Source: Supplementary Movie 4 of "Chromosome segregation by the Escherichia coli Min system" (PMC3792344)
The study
The authors combine computer simulations, biochemistry and live-cell imaging to ask whether the Min proteins, known for placing the division site, also have a role in chromosome segregation. They test MinD mutants for interaction with DNA, membrane and partner proteins.

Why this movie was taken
It tests a MinD mutant in living cells, in parallel with a wild-type movie. The cells are ΔminB (no native MinC, MinD or MinE). They express EYFP-MinC, the only fluorescent label, so brightness reports where MinC is, plus untagged MinD R219D (arginine 219 changed to aspartate) and MinE. Cells were grown at 34°C in LB for four hours with 0.01% arabinose (induces EYFP-MinC) and 30 µM IPTG (induces MinD R219D/MinE). Single greyscale panel, many cells in one field; 8 frames, recorded every 15 s, with no printed clock. Scale bar 5 µm.

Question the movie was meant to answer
Where is EYFP-MinC within cells that carry this MinD mutant, and does its distribution change over time?

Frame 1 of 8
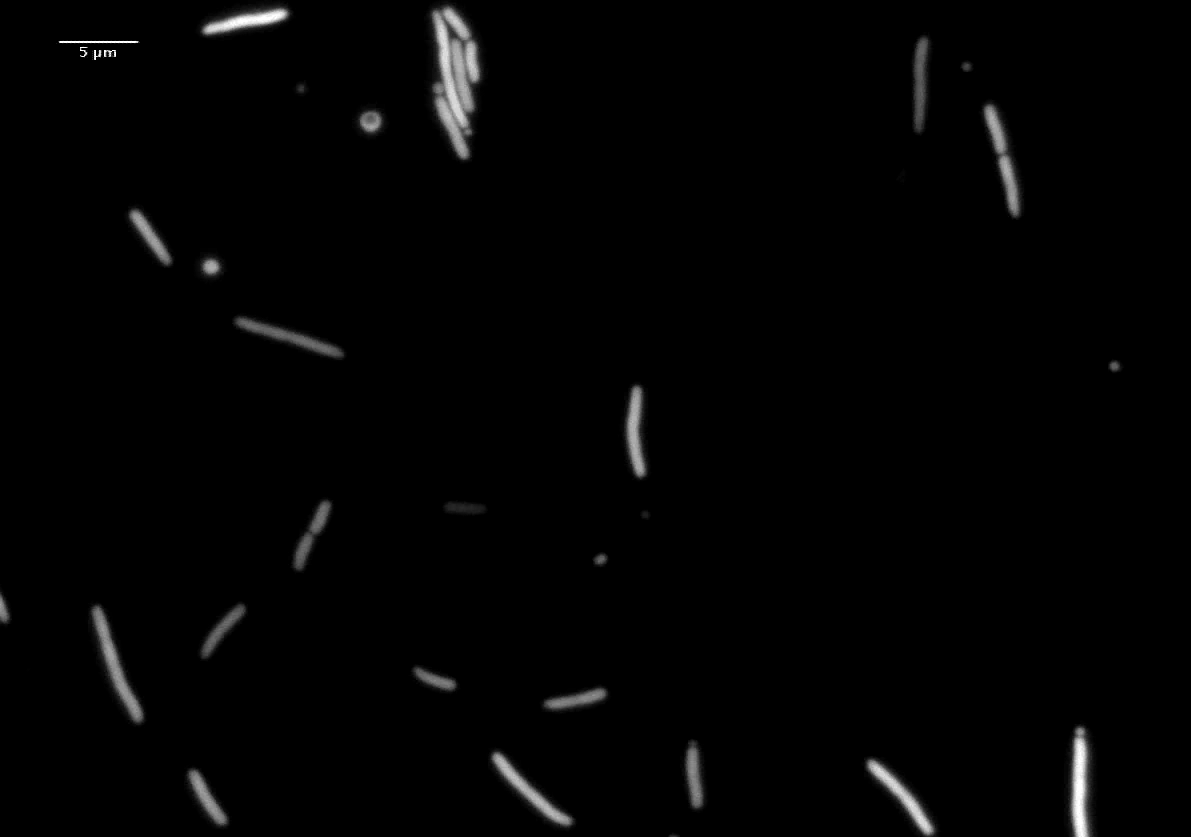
In *E. coli*, MinC blocks FtsZ assembly but depends on MinD for its location. ATP-bound MinD dimerises, docks on the inner membrane through its C-terminal amphipathic helix and recruits MinC; MinE then triggers ATP hydrolysis and releases MinD. In wild-type cells this cycle sweeps MinD and MinC from pole to pole in about 30 s to 1 min (PMC4396457), leaving midcell the least inhibited and open for division. MinD and MinE suffice for the cycle and MinC only rides on it, so EYFP-MinC reports whether MinD R219D still carries MinC, not whether MinD itself still cycles. The charge swap could alter a surface used for DNA, membrane or partner contact, and MinC's position alone cannot say which.

At this moment, EYFP-MinC fills most rods almost evenly from pole to pole, with no polar cap, no bright focus and no membrane outline, so most of it is probably diffusing in the cytoplasm. Wild-type MinD is a demanding comparison here: at this same high induction its companion movie shows MinC in bright membrane foci over a diffuse background in about half the cells, rather than neat polar caps. The mutant cells lack even the foci. Brightness differs greatly between cells, probably through uneven arabinose induction, yet dim and bright cells share the even pattern. Two rods are pinched into pairs near the middle, while small round bodies, some at cell poles, look like minicells, the product of polar division when Min control is weak. One larger sphere has a brighter rim, but it is not representative.

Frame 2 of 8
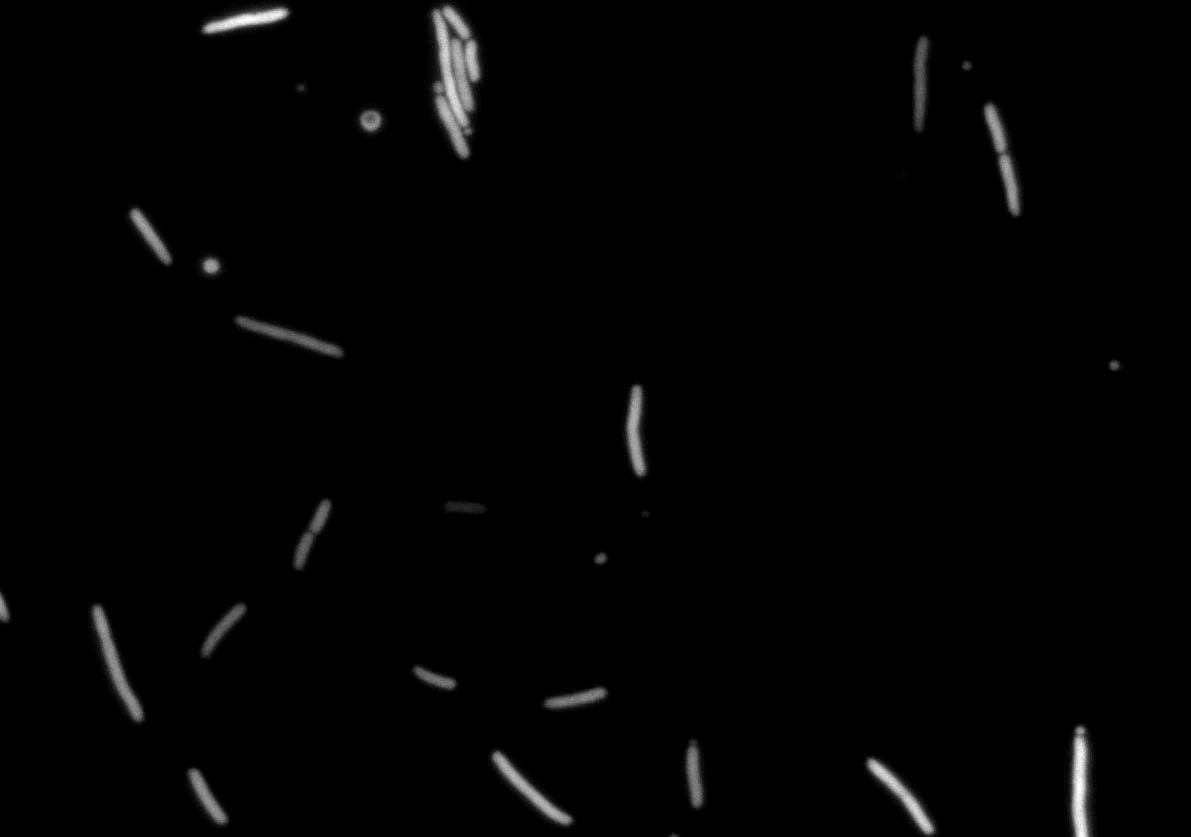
EYFP-MinC holds its even distribution through these 15 s: no rod gains a polar cap or shifts signal from one half to the other, including the long cells and the constricted pairs. In wild-type cells this interval would be a sizeable part of a Min cycle, and cells at different phases should show MinC leaving one pole or gathering at the other. The lack of change across so many cells argues against normal oscillation, though one interval cannot exclude a much slower cycle.

A steady pattern does not mean that MinC is immobile. Soluble protein can cross a bacterium within seconds, so freely diffusing MinC would look just like this. Rod edges are no brighter than their centres, which fits MinC not being concentrated by membrane-bound MinD, but weak, uniform membrane binding would be hard to see in such thin cells. The large sphere keeps its rim and remains an exception.

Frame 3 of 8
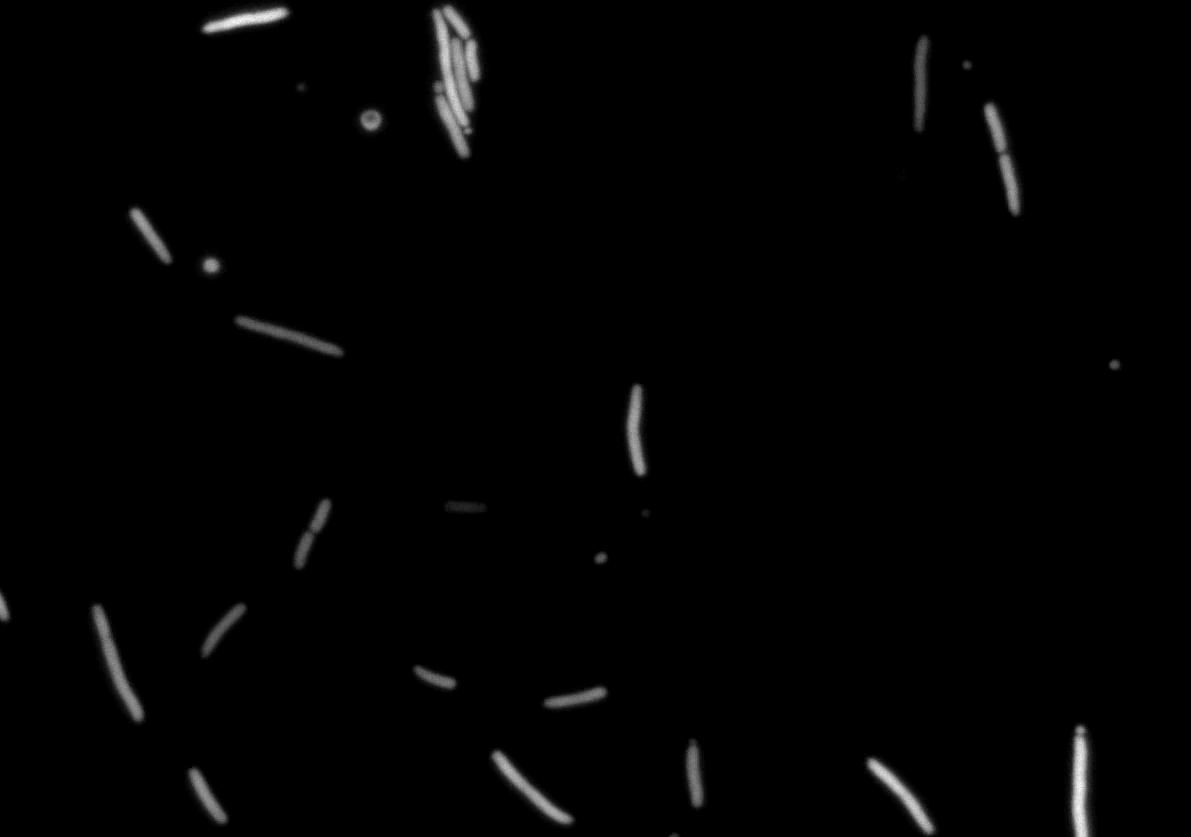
EYFP-MinC still shows no redistribution 30 s into the recording: both halves of each rod keep matching signal, and both members of the constricted pairs stay evenly filled. In the companion wild-type movie at lower induction, MinC swaps poles at almost every 15 s step in most cells, so 30 s is about one full cycle under conditions like these, and the case against MinC oscillation is stronger.

Sampling every 15 s could hide a cycle whose period happened to match that interval, but each single frame would then still catch polar caps, and none shows them. Two readings remain: MinD R219D may fail to build a membrane zone at all, or it may build one that does not hold MinC. The companion movie of MinE-EYFP with this same mutant favours the second, because MinE there lines the membrane in dense zones and bands, which MinE normally does by binding membrane-bound MinD. The two strains are not identical, however, since that one has no MinC and carries a tagged MinE.

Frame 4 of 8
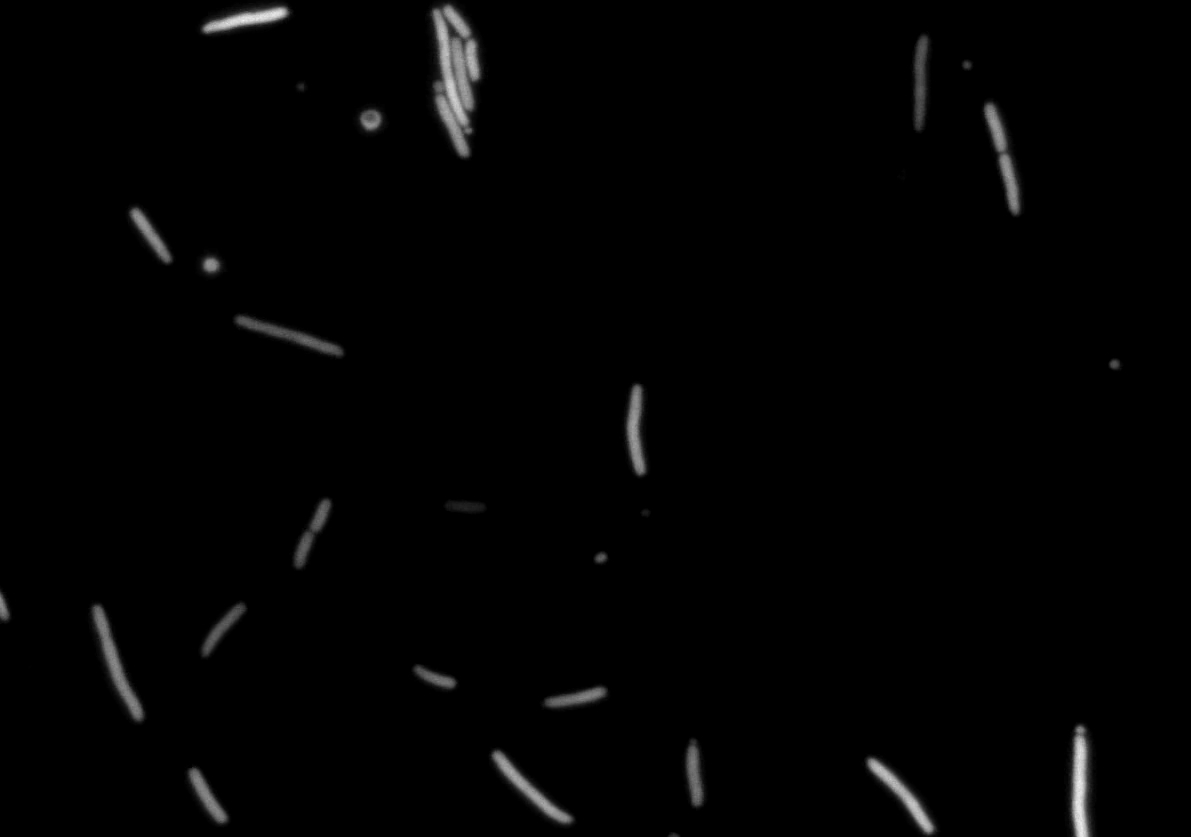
EYFP-MinC remains evenly spread 45 s into the recording. No rod gains or loses signal at a pole, and the long cells, up to about 9 µm and with room for more than one Min zone, show no banding either. MinC in these cells seems to be at a steady state rather than caught between pole switches.

That steady state need not come only from the mutation. MinE in excess over MinD could strip MinD off the membrane, or displace MinC from it, and leave MinC in the cytoplasm; neither MinD nor MinE is labelled here. The wild-type movie at the same induction is the closest control: its MinC does not oscillate cleanly either, but in about half the cells it gathers in foci that appear, move or vanish between frames, while the remaining cells look as diffuse as these. High induction therefore disturbs the Min pattern by itself, and the loss of foci is the part that goes with R219D, provided the proteins are made at similar levels.

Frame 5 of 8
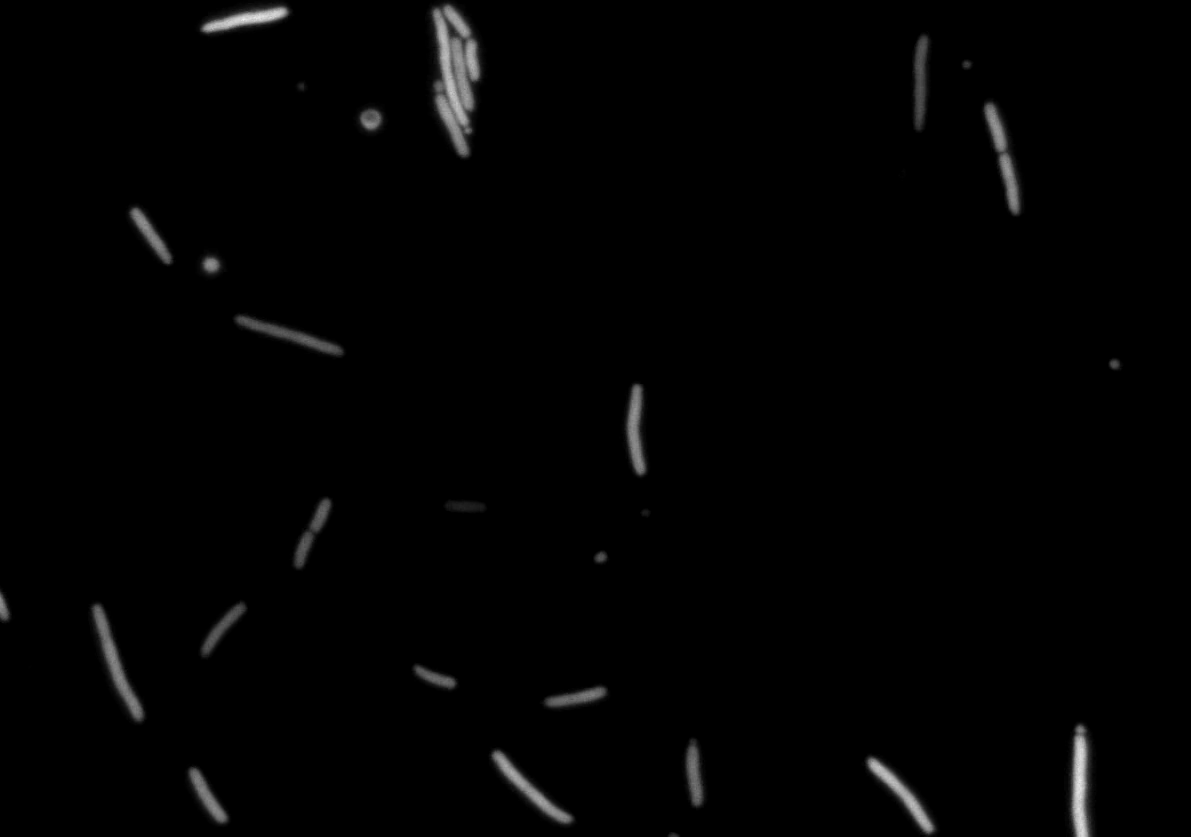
EYFP-MinC is still evenly spread 60 s into the recording, so the cells have now been followed for one to two wild-type cycles without a pole switch. A cell that had completed a cycle would also look as it did at the start, but the frames in between show no polar cap either, so a return to the same phase does not explain the match. A much slower oscillation is also unlikely, because it should still leave some cells lopsided at any moment.

The small round bodies at some cell poles also still contain MinC. If they are minicells, their filling fits a soluble protein that was simply enclosed when a septum closed near the pole, though MinC bound evenly to membrane would be enclosed too. The constricted pairs show no visible progress, as expected, since septum closure takes many minutes; this recording therefore tests Min dynamics rather than division itself.

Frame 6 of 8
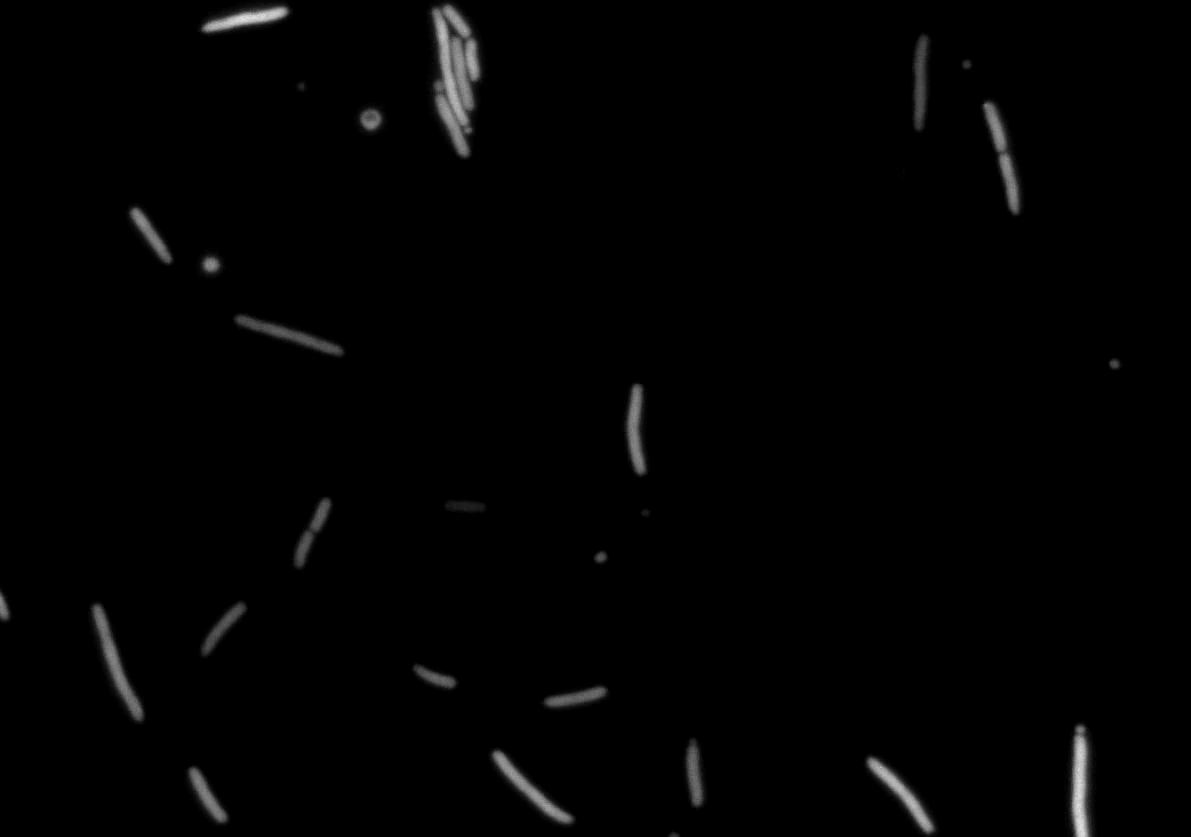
EYFP-MinC stays evenly spread through 75 s, longer than a typical wild-type cycle. No rod develops a polar cap or changes the balance between its halves, so the steady state described earlier simply continues.

The even filling also bears on DNA, which this study asks about. If MinD R219D were gathering MinC on the chromosome, the rods should show nucleoid-shaped bright blocks separated by dimmer gaps, and I see none, even in the long cells, which probably hold several nucleoids. That fits a mostly soluble MinC that spreads through the whole cytoplasm. It does not show that the mutant has lost DNA binding: MinD is unlabelled and could sit on DNA without MinC, and closely packed nucleoids could blur together at this resolution.

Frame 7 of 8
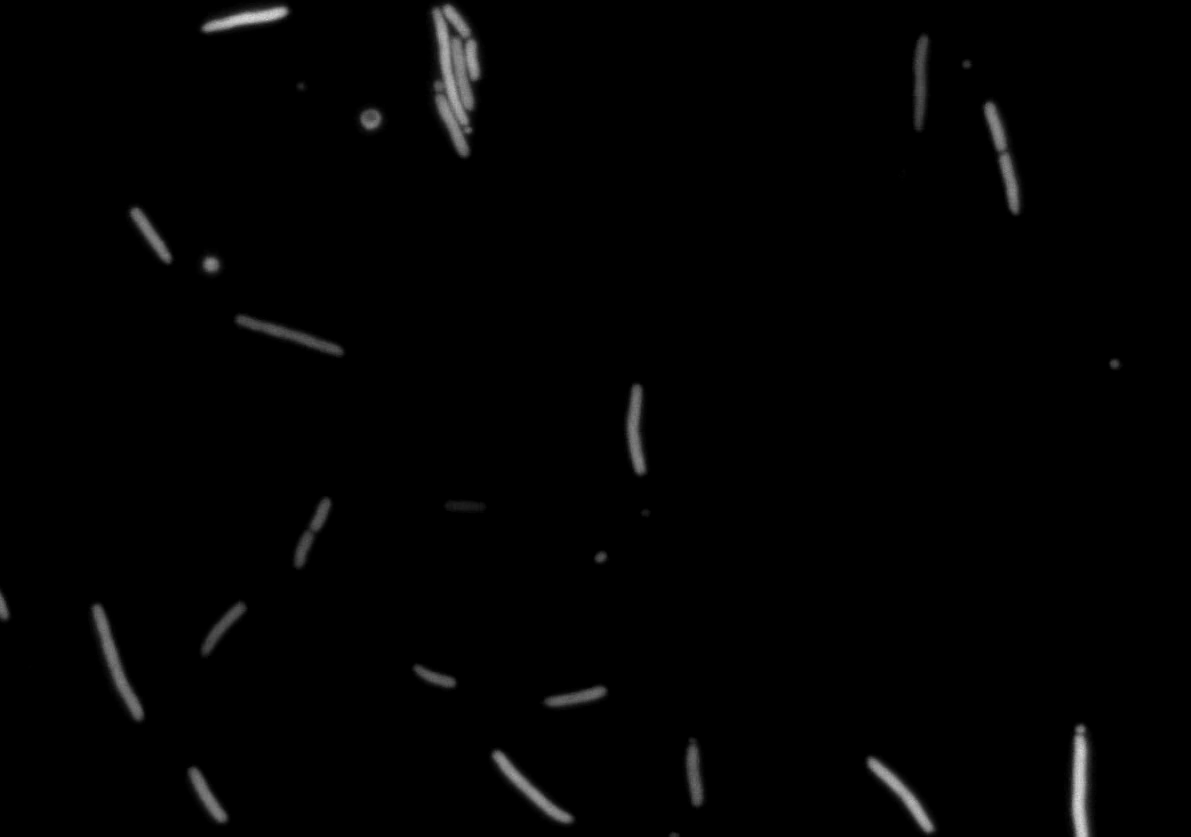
EYFP-MinC keeps its even distribution at 90 s, with no pole gaining or losing signal in any rod, so the cells have gone well past a typical wild-type cycle without a switch.

The signal across each rod helps with a choice left open earlier, between soluble MinC and MinC bound evenly to the membrane. It is highest along the cell's midline and falls toward both sides, as expected for a filled cytoplasm. MinE-EYFP in the companion movie of the same mutant gives flat-topped or edge-bright rods, so a strong membrane layer can be resolved at this magnification and is absent for MinC here. Division points the same way: in other work, MinC held around the whole membrane by MinD without effective MinE blocks FtsZ everywhere and produces long filaments, whereas two rods here are constricted. Both observations favour MinC left mostly in the cytoplasm, where it inhibits FtsZ only weakly, although a small membrane-bound fraction would go unseen and the division argument assumes functional EYFP-MinC.

The large sphere's bright rim also stays in place. Its darker, off-centre interior may be a region that excludes MinC, so the rim need not mean membrane recruitment.

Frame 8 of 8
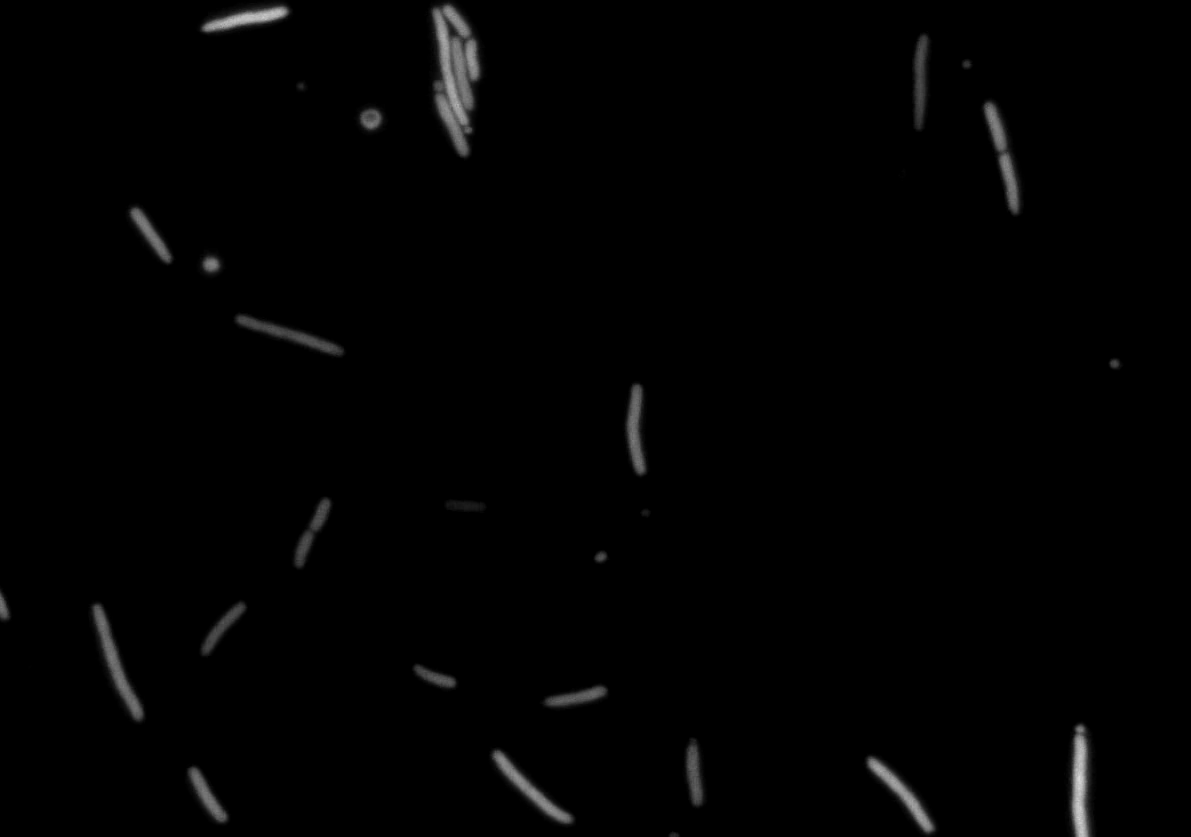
EYFP-MinC ends the recording, at 105 s, as evenly spread as it began: no rod has formed a polar cap, gained a focus or exchanged signal between its halves. With MinD R219D as the only MinD, MinC shows no oscillation over about two to three wild-type cycles. This does not mean that MinD and MinE have stopped. In the companion movie with the same mutant, MinE-EYFP lines the membrane and swings from one half to the other in at least six of 18 cells, so R219D can apparently still bind membrane and cycle with MinE. Failed recruitment or retention of MinC is therefore the more probable cause. The inference is indirect: those cells lack MinC, and MinE-EYFP is known to stimulate MinD's ATPase and displace MinC less well than untagged MinE (PMC7276532), so untagged MinE might strip this mutant more completely.

Without a MinC gradient, midcell is not marked as the least inhibited site. The minicell-like bodies and rods of very different lengths fit that loss but do not prove it, because the ΔminB parent makes minicells before induction and a plasmid-borne Min operon does not fully correct this even with wild-type proteins (PMC7276532). Separating a MinC-binding defect from a membrane or DNA defect needs labelled MinD and binding assays.

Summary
In wild-type *E. coli*, ATP-bound MinD carries MinC to the inner membrane and MinE releases it. The resulting pole-to-pole cycle, about 30 s to 1 min long (PMC4396457), keeps the division inhibitor away from midcell. Here MinD R219D is the only MinD, and MinC does not follow such a cycle. At 0 s EYFP-MinC fills each rod almost evenly, and it stays that way through 30, 60, 75 and 105 s. No pole gains or loses MinC, no focus forms, and the long cells show no bands. Total signal falls by about 30% across the field without redistribution, most simply through photobleaching. Signal is highest along each rod's midline, so MinC is probably mostly cytoplasmic, although a small membrane-bound fraction is not excluded. Two rods are already constricted and small minicell-like bodies sit at some poles, so division is not blocked throughout. Its placement may be poorly controlled, but ΔminB cells make minicells before induction too. The constrictions do not visibly advance, as expected over 105 s.

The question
EYFP-MinC is spread through the whole cell, and its distribution does not change over time. The movie answers both parts clearly at this resolution: frame 1 shows the even filling in dim and bright rods alike, and frames 3, 5, 6 and 8 show it unchanged. Many cells sampled at every time point without a polar cap make slow or undersampled oscillation unlikely. The controls limit what this means. With wild-type MinD at the same induction, MinC does not oscillate cleanly either, but forms shifting foci in about half the cells; at lower induction it swaps poles at almost every 15 s step in most cells. The difference that goes with R219D at matched induction is therefore the loss of these foci. The cause is answered only partly. MinE-EYFP still lines the membrane and moves between cell halves with this mutant, so lost MinC recruitment or retention is more likely than a general failure of membrane binding, although altered MinD:MinE levels could contribute. The movie says nothing direct about DNA binding.

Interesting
First, MinC and MinE seem to part company in this mutant: MinE-EYFP keeps a moving membrane pattern in its companion movie while EYFP-MinC here is diffuse. R219 may lie in or near a surface needed for MinC. Confidence is moderate, because the movies are of different strains and the tag weakens MinE (PMC7276532). Labelled MinD R219D imaged together with MinC and untagged MinE, plus a MinC-binding assay, would test this.

Second, constricted rods show no MinC band at the constriction. MinC can bind FtsZ, and in other work MinD helps bring it to septa, so the mutant may also fail there. Confidence is low to moderate, because FtsZ may already have left and a narrow neck holds little signal. Co-imaging FtsZ with EYFP-MinC, with wild-type MinD as control, would test this.

Third, the large sphere, about 1.3 µm across, keeps a bright, uneven rim around a darker, off-centre interior. It could be a damaged, rounded cell whose vacuole-like space excludes MinC. Confidence is low, from one example. Membrane and DNA dyes with a viability stain would help.

